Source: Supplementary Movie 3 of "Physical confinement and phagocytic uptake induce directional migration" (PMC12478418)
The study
The authors film BV-2 cells, a mouse microglia-like line, given antibody-coated beads, either in open medium or confined under a soft 1% agarose gel. They test how confinement, the cytoskeleton and adhesion bear on bead uptake and cell movement.

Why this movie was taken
It tests the part played by non-muscle myosin II, using the inhibitor blebbistatin (30 µM) against its solvent, DMSO. Four labelled panels: DMSO media (top left), DMSO confined (top right), blebbistatin media (bottom left), blebbistatin confined (bottom right). The glass is coated with fibronectin. Grey is relief contrast, showing cells and 2 µm beads. Red is pHrodo on the mouse IgG coating the beads; it fluoresces in acidic compartments such as the phagolysosome, so it reports internalised beads. Blebbistatin itself also fluoresces in the red channel, and its fragments are not beads. Beads were added shortly before imaging, 20x objective, one frame every 10 min for 8 h. Scale bar 50 µm.

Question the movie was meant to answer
Does inhibiting myosin II change bead uptake or the way cells move, and does this depend on confinement?

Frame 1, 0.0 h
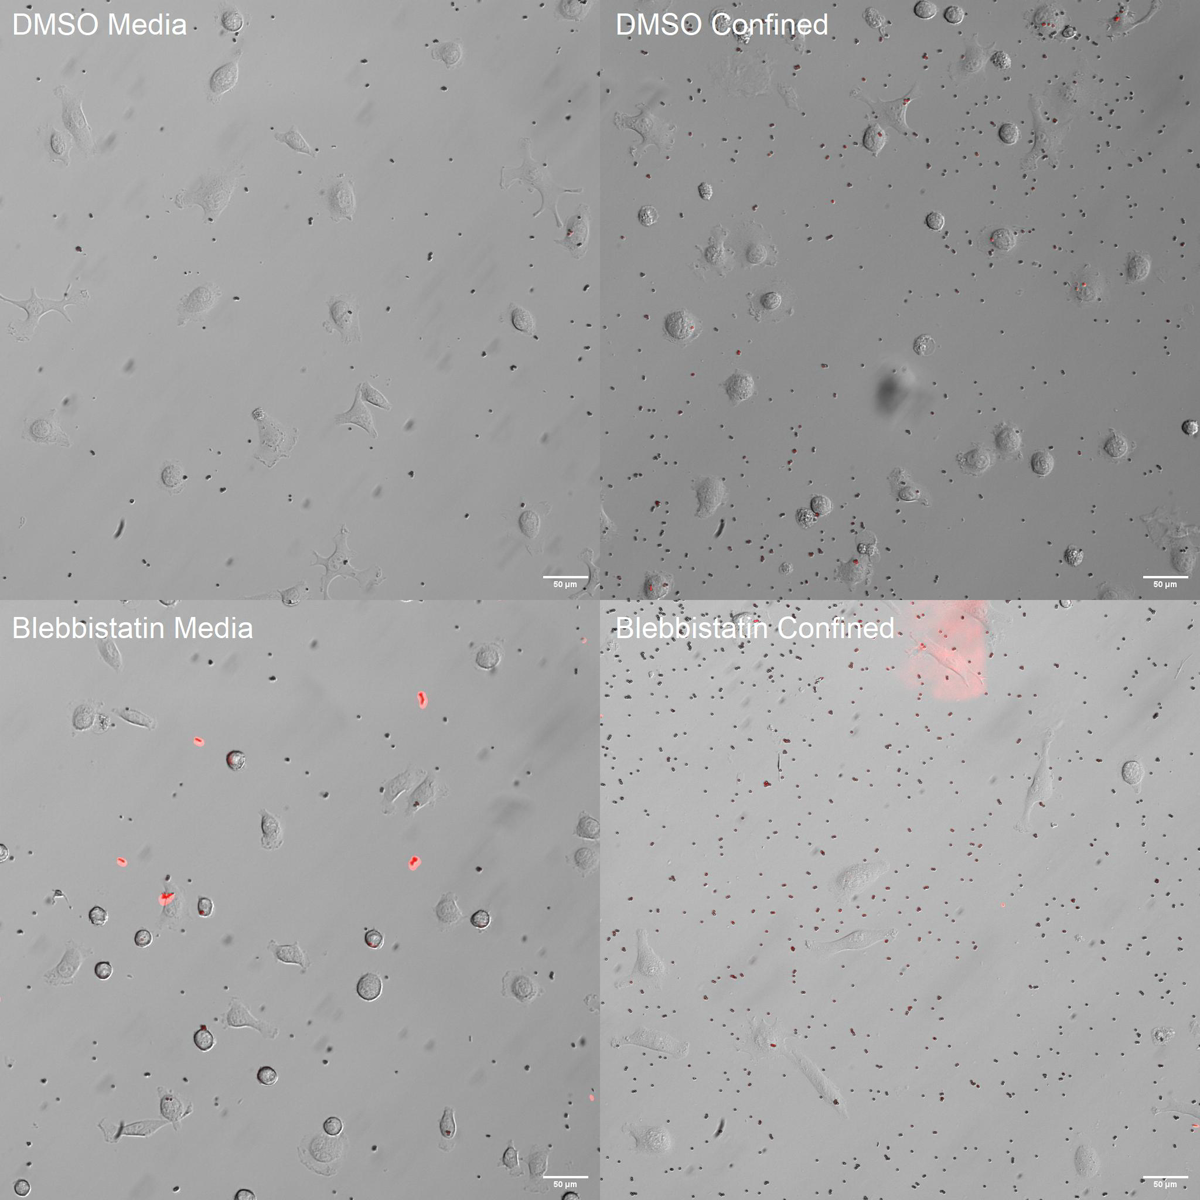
BV-2 cells are microglia-like phagocytes. In macrophages and microglia, Fc receptors bind the IgG on a particle, actin pushes a membrane cup around it, and the sealed phagosome acidifies as it matures, which is what brightens pHrodo here. Myosin II pulls on actin filaments. It supplies cortical tension and retracts the cell rear, and its role in cup closure is less settled. Blebbistatin blocks that pulling, so the movie asks whether uptake and movement need contractility, and whether an agarose roof changes the answer.

Uptake has barely begun. In DMSO a few cells already hold pHrodo-bright beads, one at the edge of the media field and several under agarose. Many free beads glow faintly too, so weak signal alone does not prove ingestion. Control cells in media range from rounded to branched, while many confined controls have a domed body ringed by a thin, ragged lamella, so they are probably still settling under the gel. Blebbistatin cells in media are mixed, many of them round and poorly spread; several under agarose are already long and slender, an early hint of weak rear retraction. The intense fragments and broad haze are probably drug fluorescence. Confined cells also meet far more beads, so raw uptake cannot be compared directly with media.

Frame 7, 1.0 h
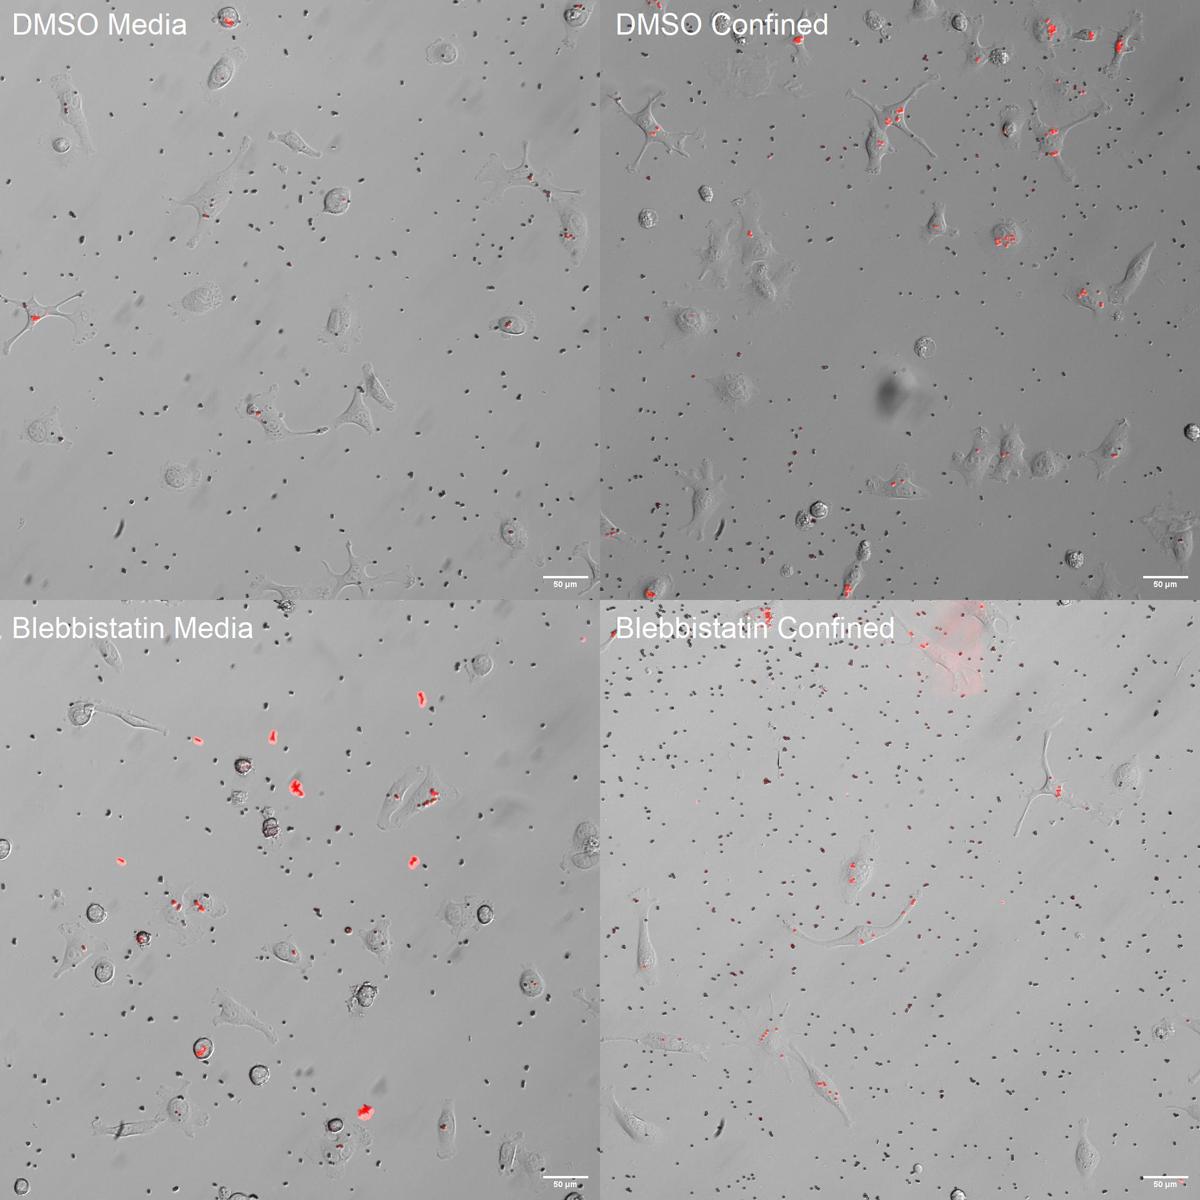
Uptake is now under way in all four conditions, so these cells can engulf and acidify IgG beads with myosin II inhibited. Cells in both blebbistatin panels hold pHrodo-bright beads, the clearest appearing within roughly the first half hour. Actin-driven cup extension is probably enough to finish many phagosomes, but one hour cannot show whether the rate is normal. In media, free beads more than double in density as they settle, so encounter rate is itself changing.

The confined controls have spread: many domed cells are now branched or polarised, which supports the idea that they were still settling. Most of their bright beads lie in or near the cell body.

Under agarose, blebbistatin cells instead draw out. One lengthens from about 100 to 170 µm into a thin arc with bright beads in the body and along its arms, and another draws both ends into long processes while a third, broad lamella opens sideways. Protrusion probably continues while retraction lags. In blebbistatin media some round cells have flattened, but others fail: one spread cell shrinks within about 10 min into a spiky round body and a large round cell turns ragged. Early toxicity or a poor start after plating could both explain that.

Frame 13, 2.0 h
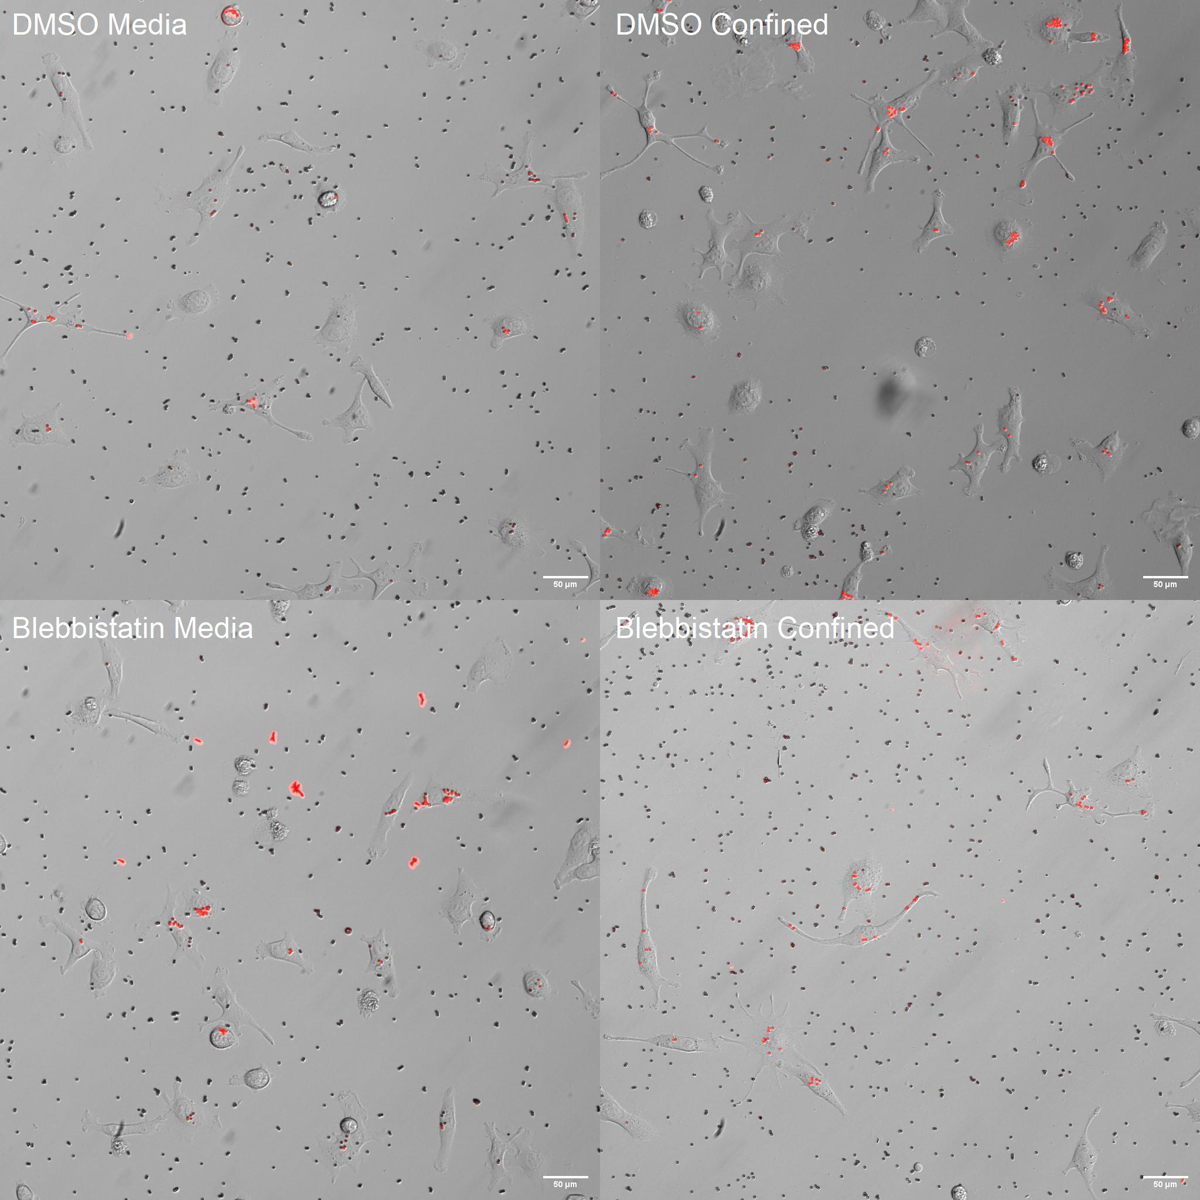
Microglia-like cells keep loading acidified beads in all four conditions, so myosin II inhibition still does not block uptake. In blebbistatin media, several cells gain bright beads, and one of two neighbouring cells gathers rows of them around its nucleus while the other draws out into a slender spindle. A paler, haloed drug fragment touches the bead-packed cell, but most of its signal sits on separate beads. Some round cells there flatten, though others stay round with beads inside, so full spreading is not required for ingestion.

Under agarose, blebbistatin cells keep stretching: one spindle goes from about 100 to 150 µm, while the arc-shaped cell barely moves, with bright beads toward both ends. However, the cell with two long processes shortens both by about 40%, to roughly 30 µm each, as its body shifts about 30 µm toward a new arm carrying bright beads. Partial retraction therefore still happens; residual myosin or loss of adhesion could explain it.

Confined controls also extend branches with bright beads at some tips, and a media control does likewise, so beads far from the body are not specific to blebbistatin. Another media control rounds and splits in two at about 1.5 h, and a confined control cluster separates.

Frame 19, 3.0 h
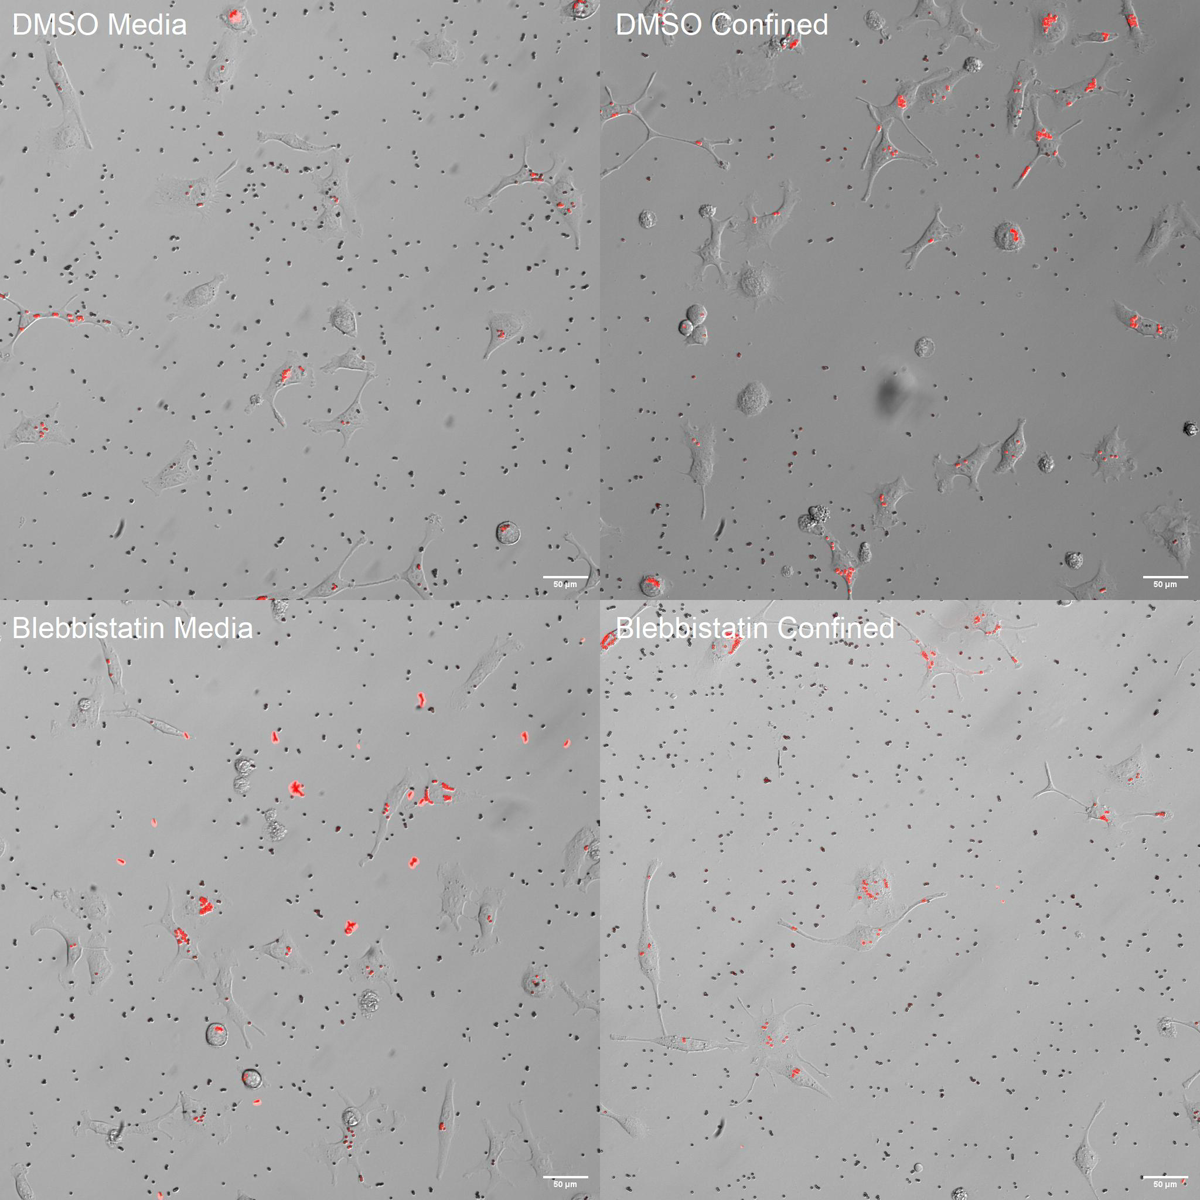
Body movement and rear retraction appear to be coming apart in blebbistatin-treated cells under agarose. The forked cell shifts its body about 20 µm toward its bead-bearing arm, yet leaves a thin, branched process behind. A neighbouring spindle stretches from about 150 to 190 µm with little body displacement. Protrusion and some body movement therefore persist, while the rear probably detaches slowly. The arc-shaped cell keeps its length, but bright beads become sparser in one arm and more numerous near the body, perhaps through microtubule transport, which does not require myosin II.

In confined DMSO, a cell carrying a few bright beads rounds up at 2.5 h, shows a bar across its middle that looks like a metaphase plate, and within 20 min becomes a cluster of three round lobes. That sequence favours division, with an extra lobe or a three-way split, over death.

In blebbistatin media, several round cells flatten and another gains a bright bead while staying round. The bead-packed cell shuffles its rows around the nucleus and keeps adding beads, while a drug fragment beside it stays distinguishable by its pale halo. This is clear uptake with myosin II inhibited.

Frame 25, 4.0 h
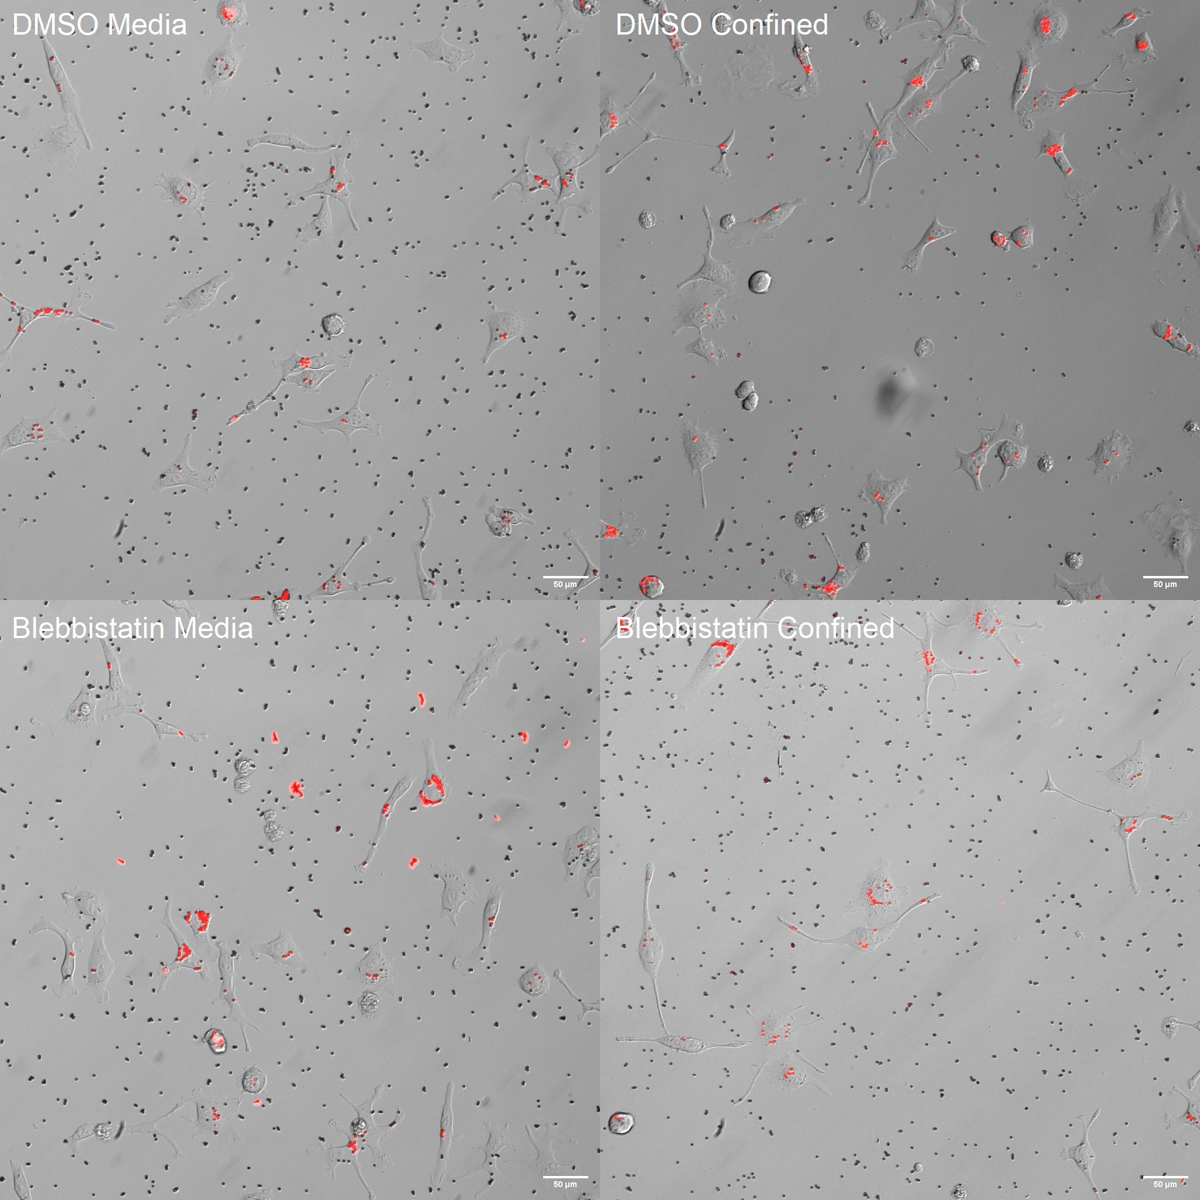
Division is clearly part of the control story, with and without agarose. A round, bead-laden DMSO cell under agarose splits at about 3.8 h into unequal daughters: the smaller gets most of the bright beads and stays round while the larger begins to spread, so phagosomes can be inherited unequally. A neighbouring domed cell rounds and becomes a pair, and another has just rounded. In the earlier three-lobed cluster, the small third lobe merges back into one neighbour, leaving two flattened, bead-bearing cells still joined by a thin bridge. That is division rather than death, though an irregular one. In media, a bead-bearing control also rounds and gives two spreading daughters.

Under agarose with blebbistatin, the forked cell moves its body about 30 µm and grows a new process of roughly 70 µm, while its old rear stays anchored by a thin tether. The spindle and arc-shaped cells scarcely move. This again fits continued protrusion with slow rear release.

In blebbistatin media, the bead-packed cell gathers its beads into a ring around its nucleus, as loaded phagosomes often do when carried inward on microtubules. One bead-bearing cell there stays round without splitting; blebbistatin is known to block cytokinesis, but mitosis is unproven here.

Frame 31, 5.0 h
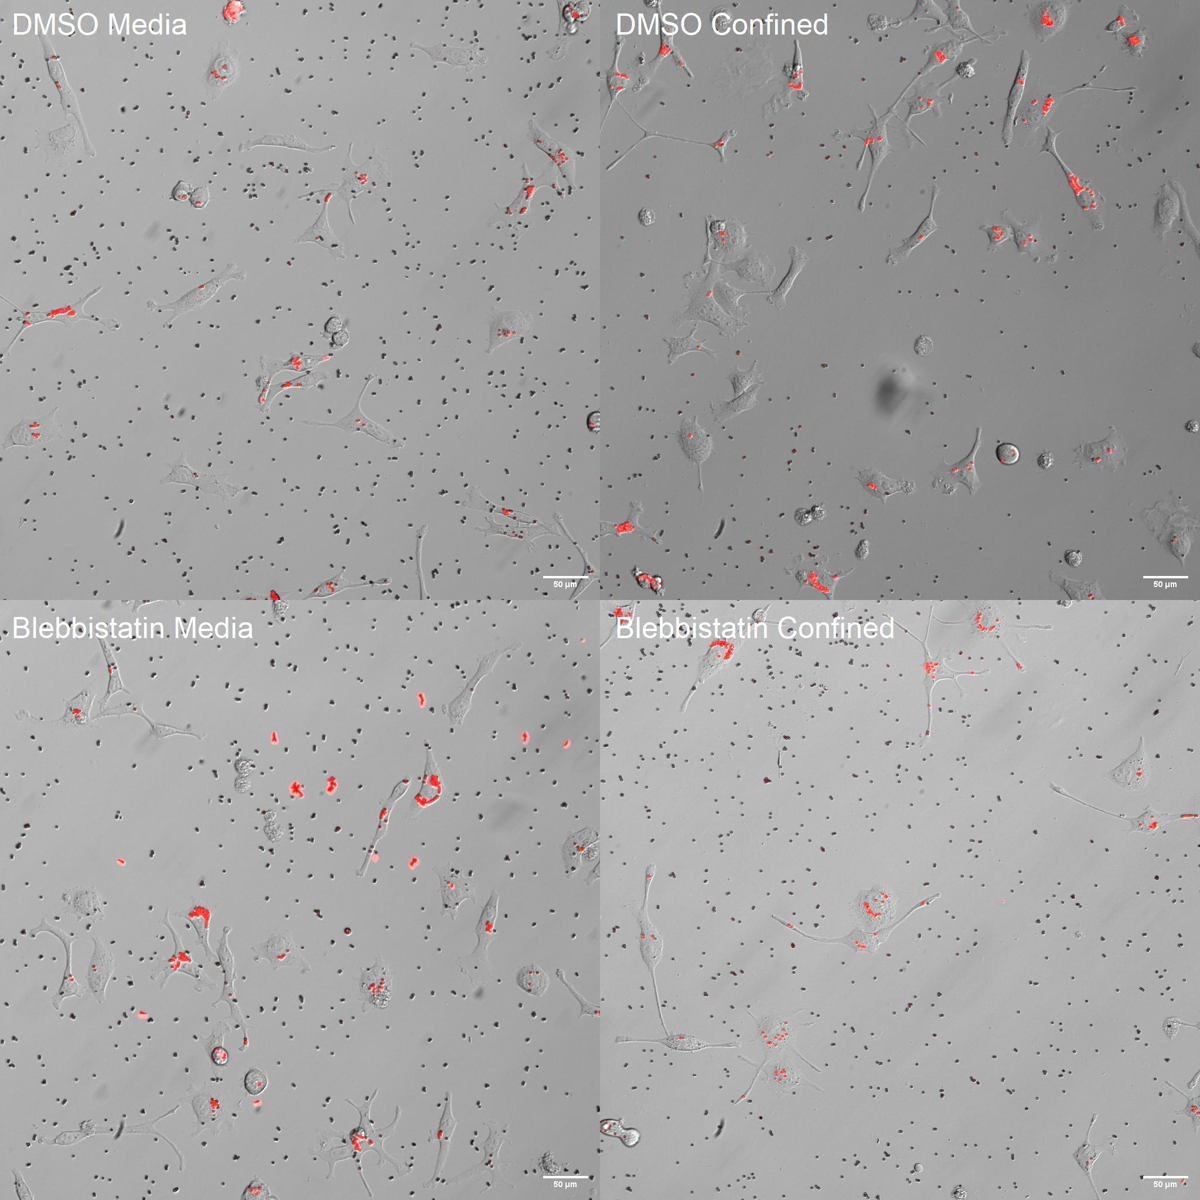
Control cells finish division and respread quickly, while the one blebbistatin-treated cell that seems to attempt it is slow. Under agarose, the rounded DMSO cell from 4.0 h splits within about 10 min, and its probable daughters have flattened by 5.0 h, as have neighbouring pairs. In media, a bead-bearing control rounds and becomes a pair, and a bead-poor neighbour does the same. In blebbistatin media, the bead-bearing round cell stays single and compact. At the edge of the confined blebbistatin field, a round cell lengthens from about 4.5 h and pinches in a waist over the next half hour. This looks like a cleavage furrow closing slowly, so some contractility may remain, though blebbing or passive pinching could look similar.

The confined forked blebbistatin cell loses its new 70 µm process, most of it within about 20 min, while its body moves about 20 µm toward its bead-bearing arm, but the old rear tether persists. So retraction is selective, perhaps depending on local adhesion, rather than uniformly blocked.

Cells in blebbistatin media still load beads: at least two gain bright signal, showing that uptake or phagosome acidification continues at 5 h.

